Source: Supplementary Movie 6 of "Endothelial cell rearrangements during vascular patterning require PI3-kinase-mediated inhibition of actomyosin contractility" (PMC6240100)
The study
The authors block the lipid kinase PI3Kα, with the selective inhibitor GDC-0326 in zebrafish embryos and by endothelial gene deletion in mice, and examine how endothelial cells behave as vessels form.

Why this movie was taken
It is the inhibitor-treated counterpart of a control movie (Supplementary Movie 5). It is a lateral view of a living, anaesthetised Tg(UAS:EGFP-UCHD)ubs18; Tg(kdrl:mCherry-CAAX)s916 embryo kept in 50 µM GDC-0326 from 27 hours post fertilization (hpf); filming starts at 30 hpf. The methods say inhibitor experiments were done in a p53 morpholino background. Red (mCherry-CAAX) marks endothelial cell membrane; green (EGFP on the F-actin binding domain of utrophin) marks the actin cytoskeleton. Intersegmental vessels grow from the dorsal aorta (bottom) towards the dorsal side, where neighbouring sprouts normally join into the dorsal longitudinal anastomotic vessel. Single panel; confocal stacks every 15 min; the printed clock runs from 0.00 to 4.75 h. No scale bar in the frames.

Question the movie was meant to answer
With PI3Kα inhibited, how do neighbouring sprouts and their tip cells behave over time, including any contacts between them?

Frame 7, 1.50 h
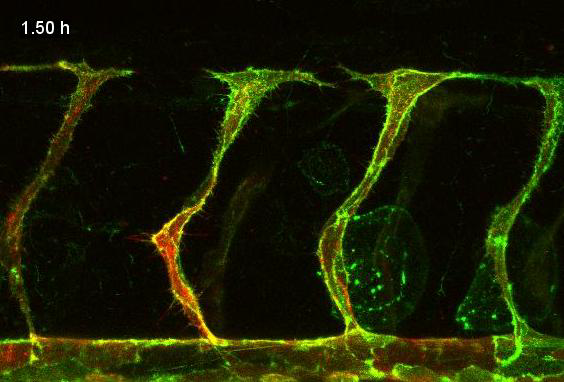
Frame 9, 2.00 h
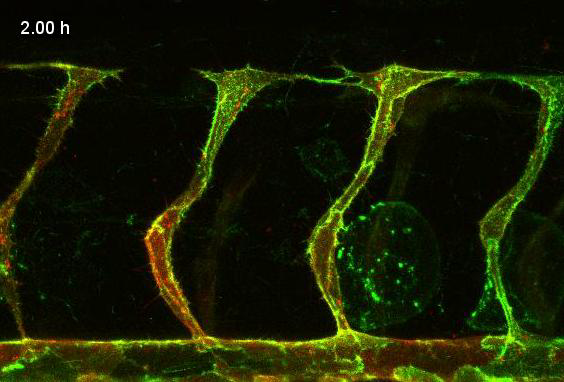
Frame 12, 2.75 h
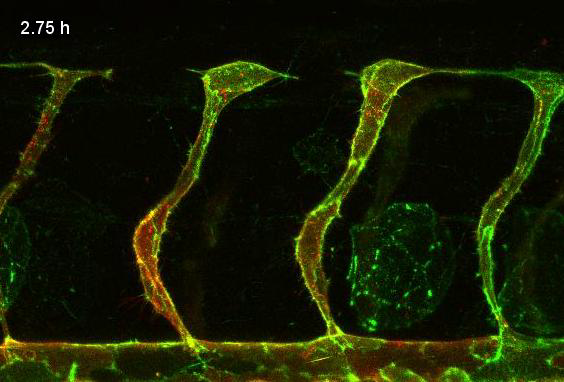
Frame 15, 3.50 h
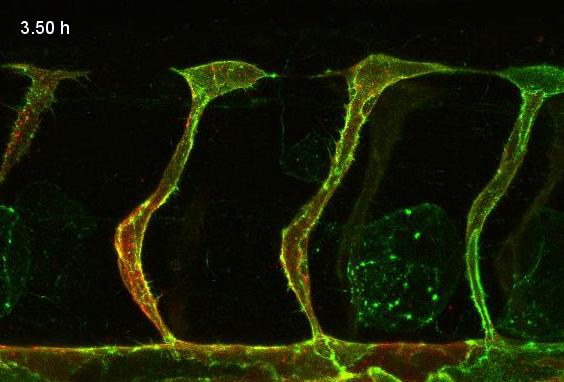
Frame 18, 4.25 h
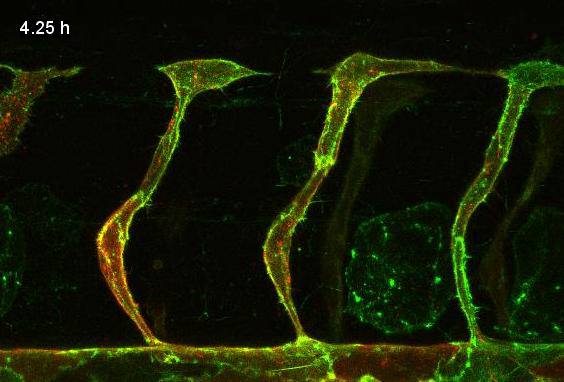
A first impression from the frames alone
Two UCHD-bright bands on the stalk converge to a single waist. Seen: bands bracketing a slender segment move from about a third of the stalk apart at 2.25 h to a single narrow waist by 3.50 h. Inference: if they are the ends of a tip-stalk overlap, the cells are losing overlap when junctions would normally lengthen. A failure to elongate junctions in the stalk could share a cause with the unstable contact above. Alternatively, a thin intervening cell portion is being squeezed out or an actin ring is sliding along one cell.

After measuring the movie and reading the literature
One cell boundary climbs a vessel stalk
In one of three measured sprouts of one drug-treated zebrafish embryo, two bright actin bands come together because a single boundary between two differently coloured regions climbs the stalk, possibly as an upper cell pulls up its rear end; the cause is untested.

Two bright actin bands on the third sprout's stalk do come together, in one of three treated sprouts measured, in a single embryo. What cannot be tested here should be said first: no junction marker, no single-cell label and no second treated embryo, so overlap, cause and mechanism remain open.

The movement is one-sided. From frame 7 to 16 the lower band climbs from about 130 to 176 px above the aorta while the upper stays at 188-205 px. The gap falls from 57-72 px, about a quarter of the stalk, to about 20 px at 3.50 h; the bands become one at about 4.0 h. The merged node then brightens and moves on to 216 px. The slender part of the tube keeps its width, so nothing is simply pinched out.

The colours suggest what the band is. Cells here carry different amounts of the green and red reporters, and a step between less green and greener territory climbs with the lower band (rho 0.97 with time). At fixed places the ratio falls from about 1.3-1.4 to 1.0 as it passes. This favours a moving cell boundary over a ring sliding on one cell. Repeating the fit on seven vessels, only this one has a steady, sign-consistent dorsal climb; the other two treated and four control vessels do not, though one control has a weak dorsal drift with an inconsistent step and two are poor tests.

Whether the upper cell pulls up its rear or the lower cell pushes forward cannot be told. One measurement goes against the simplest two-cell picture: until frame 13 the middle segment is greener than the tissue both above and below it, so a third cell is possible. The colour step also sits 7-25 px below the band.

A general failure to elongate stalk junctions is not supported by this movie: sprout 4 of the same embryo keeps a long hairpin, and a control vessel also forms waists and bright nodes. The control starts at an earlier-looking stage.

The paper reports the static counterpart, shorter ZO-1 junctions and dorsal gaps; Fig. 3g appears to show this movie with most of the stalk cropped off, and Supplementary Figs 2 and 6 do not show the event. The nearest published behaviour is in rasip1 mutants, where a detached stalk cell retracts dorsally and leaves its partner unpaired. What is left as new is one possible example of this under PI3Kα inhibition, beginning mid-stalk. A VE-cadherin or ZO-1 reporter with single-cell labels, in treated and stage-matched control embryos, would decide.

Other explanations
1. The lower cell advances dorsally under or past the greener one (ordinary front-led rearrangement): same colour front expected, not separable here. About 25%.
2. A third, greener cell or cell portion between the bands shortens or leaves. For: the middle is greener than both neighbours in f7-13. Against: only the squeezing version is opposed by the persistent width. About 15%.
3. Lumen front or inflating pocket. Against: no widening behind the front at 165-182 px and no reason for a colour step. For: 130-150 px widens from 17-18 to 22-25 px around f10-11. About 5%.
4. Actin ring sliding on one cell. Against: the colour step travels with it. Under 5%.
5. Drift, projection, compression or a width effect on G/R. Against: aorta-anchored trend, both channels, and a G/R fall at unchanged width. Under 3%.

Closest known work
PMC8380458 (opened), rasip1 mutants, the nearest: in zebrafish ISVs a stalk cell detaches from the aorta, its junction ring is released, it 'retracted' to the dorsal part and the other cell is left unpaired. Same: dorsal withdrawal and loss of pairing. Differs: mutant, VE-cadherin reporter, starts at the aortic base. Left as new: at most one example, in a PI3Kα-inhibited embryo, of a boundary that climbs from mid-stalk and meets a second band.
PMC6119192 (opened): UCHD-bright junction poles move and the old junction is pulled forward to merge with a new one. Differs: about 6 min cycles, DLAV, net elongation; here about 2 h and a closing gap.
PMC6240100 (opened): source, static shorter junctions.
PMC5738342, PMC5814147, PMC4961802: search listing only.

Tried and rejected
First centreline wobbled; replaced, whose aorta anchor failed in several early frames; re-anchored to the aortic wall. Before frame 7 the bands are too tangled to track. Squeezed-out thin segment rejected. General failure to keep long junctions rejected: treated sprout 4 keeps a long hairpin and its boundary stays at about rows 226-246 from f9; treated sprout 2 shows no dorsal trend. Drug-specific waists and bright nodes rejected: control vessel 4 has them. The seven-vessel step fit is noisy where colours are similar (C2, C4) and early in T4, so absence there is weak evidence.

